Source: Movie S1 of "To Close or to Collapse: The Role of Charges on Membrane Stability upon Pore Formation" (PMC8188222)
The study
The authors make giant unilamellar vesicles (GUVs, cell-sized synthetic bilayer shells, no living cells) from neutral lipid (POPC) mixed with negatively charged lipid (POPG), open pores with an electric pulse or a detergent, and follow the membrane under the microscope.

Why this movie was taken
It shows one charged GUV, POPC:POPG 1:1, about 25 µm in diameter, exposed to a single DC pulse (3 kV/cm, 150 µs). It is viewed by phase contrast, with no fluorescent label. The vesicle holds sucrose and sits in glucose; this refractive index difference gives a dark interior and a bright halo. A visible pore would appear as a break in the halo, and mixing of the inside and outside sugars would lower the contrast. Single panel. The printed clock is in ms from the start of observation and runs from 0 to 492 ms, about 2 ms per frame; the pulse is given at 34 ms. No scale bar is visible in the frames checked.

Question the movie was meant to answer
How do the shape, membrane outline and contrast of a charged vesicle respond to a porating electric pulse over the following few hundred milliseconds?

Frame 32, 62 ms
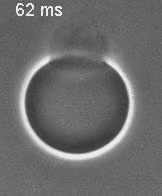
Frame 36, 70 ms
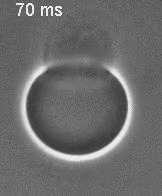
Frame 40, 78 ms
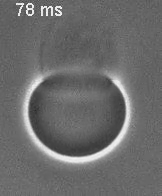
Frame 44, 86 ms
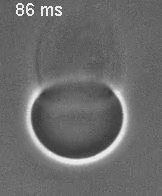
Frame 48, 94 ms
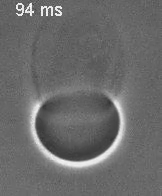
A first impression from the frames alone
The rim consumes membrane at a nearly constant speed, whatever the remaining cup size. Seen: the opening widens, passes the equator and the cup shrinks to a small bowl, with no visible stall or acceleration (62-126 ms). Spherical-cap estimates in the notes put rim speed through the membrane near 0.5 µm/ms throughout, while area lost per unit time rises and falls with rim length. Established: release of stored tension through a pore should slow as tension falls, and edge tension should close the pore. Inference: a steady local process at the edge, such as turning flat charged bilayer into tubules, sets a constant driving force against water drag. Viscosity times this speed is only of order 1 µN/m, far below lysis tension, so a very weak edge-localised drive could be enough.

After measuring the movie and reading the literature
Bursting vesicle's edge eats membrane at steady speed
In both electrically burst charged vesicles that could be tracked, the open edge used up membrane at a nearly steady speed while the vesicle shrank about threefold, but the two speeds differed 2.4-fold and a detergent-burst vesicle slowed down instead.

Two results limit this finding from the start. The reader's window opens during an acceleration, and of three other collapse movies examined, one repeats the steady speed (Movie 2), one cannot test it (Movie 3) and one, burst by detergent, slows down (Movie 6). Tests of charge, viscosity and many vesicle sizes cannot be run on these movies.

In the main movie I traced the remaining cup in every frame. It stays close to a truncated sphere and shrinks, rather than being swept by a rim at fixed radius. Membrane lost per rim length climbs from 0.15 µm/ms at 50 ms to 0.46 at 70 ms, then stays at 0.47-0.55 over 74-128 ms while the radius falls from 11.6 to 4.2 µm. Speed scales with radius to the power -0.10 (-0.07 to -0.17 over thresholds). Synthetic cups show that laws of power +1 or -1 would have been found; a weak late rise is not excluded.

Movie 2 is the useful repeat. A first coarse reading was too noisy to decide. Twelve finer hand readings give 0.20-0.24 µm/ms between 129 and 253 ms, exponent -0.18±0.11, while radius falls from 12.8 to 4.2 µm and half-angle stays within 112-121°. There, size changes almost alone. So 2 of 2 trackable pulse-burst vesicles have a steady phase, at speeds that differ 2.4-fold. I claim nothing wider.

What is seen is the near size-independent speed, and in the labelled vesicle tubules behind the rim. Fading stored tension and edge tension as main drivers fit poorly. A fixed energy gain per area of bilayer turned to tubules, balanced by water drag, fits best, but the cause is untested. A rough orifice estimate puts cup tension at 3-5 µN/m, above the reader's 1 µN/m. The paper's 105 nm bound on tube diameter would allow about 23 µN/m, which makes the source plausible only.

The source paper shows these bursts as stills (Fig 1, S1) and plots pore size only for closing pores and partial bursts (Fig 4, S9). I found no burst kinetics. PMC11481189 already fits radius and pore angle in exploding vesicles, including a tubule-sprouting mode, with spontaneous curvature against viscous loss. The mechanism is therefore known for a sister system; the flat speed after a run-up is the part left.

The deciding test is frame-by-frame speed in many vesicles of different size at fixed composition, then with outside viscosity and calcium varied.

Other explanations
1) Stored tension released through the pore. Predicts slowing as it relaxes. Against: v rises, then stays flat while most area is lost, in 2 of 2 pulse bursts. For: Movie 6 slows. It may help the initial opening. About 5% for the plateau.
2) Edge tension as driver. Predicts v ~ 1/R, and it resists opening at half-angles above 90°. Against: exponents -0.10 and -0.18±0.11, with half-angles above 90°. Both exponents are slightly negative, which would fit edge resistance easing or a small size effect. About 5% as main driver.
3) Compensation: drag, angle, edge resistance and a changing drive cancel. Less likely after Movie 2, where angle barely changes, but not excluded. About 15%.
4) Measurement artefact (threshold, cap shape, tilt, hand-read rims in Movie 2). Thresholds shift the level by about 10%, not the flatness; imposed laws are recovered. About 10%.

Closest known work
PMC11481189 (opened; figures not viewed) is nearest. Light-oxidised vesicles explode; in the 'no-curling' mode tubules sprout from the rim and collapse takes about 100 ms or less. It models an open shrinking sphere, fits radius and pore angle over time with spontaneous curvature against viscous loss, and links this mode to charged electroporated vesicles. Same: geometry, tubules, proposed drive. Different: trigger and lipids. Left as new: the flat membrane-consumption speed, not stated in the parts I read, though its energy terms may well imply it (inference).
PMC8188222 (source, opened): same events, static energetics only.
PMC10919074 (opened by keyword): same pulse, POPG asymmetry, burst fractions and edge tension; no burst kinetics in passages read.
PMC6081385 (search listing only): charged electroformed vesicles asymmetric, with nanotubes.

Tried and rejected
- One speed for all charged vesicles: rejected, 0.5 against about 0.21 µm/ms.
- First Movie 2 reading with coarse chords gave interval speeds of 0.13-0.38 µm/ms and half-angles of 90-112°, which did not show constancy. Replaced by 12 finer hand readings on three-frame averages; the disagreement shows the size of the reading error. Scale assumes 30 µm = 240 px. Cup radius shrinkage slows after about 261 ms and is outside the steady claim.
- Movie 2 linear radius (R²=0.998) is not by itself a constant-speed test; a check is.
- Movie 3: radii 16.1 and 7.7 px 63 ms apart, poor fits; order 0.1-0.2 µm/ms only (inference).
- Movie 6: intact outline falls 13 percentage points in the first 300 clock-ms and about 2 late. It contradicts a general rule, with uncertain clock, detergent and outline-only measure.
- v~R and exponential loss: rejected in the main movie.

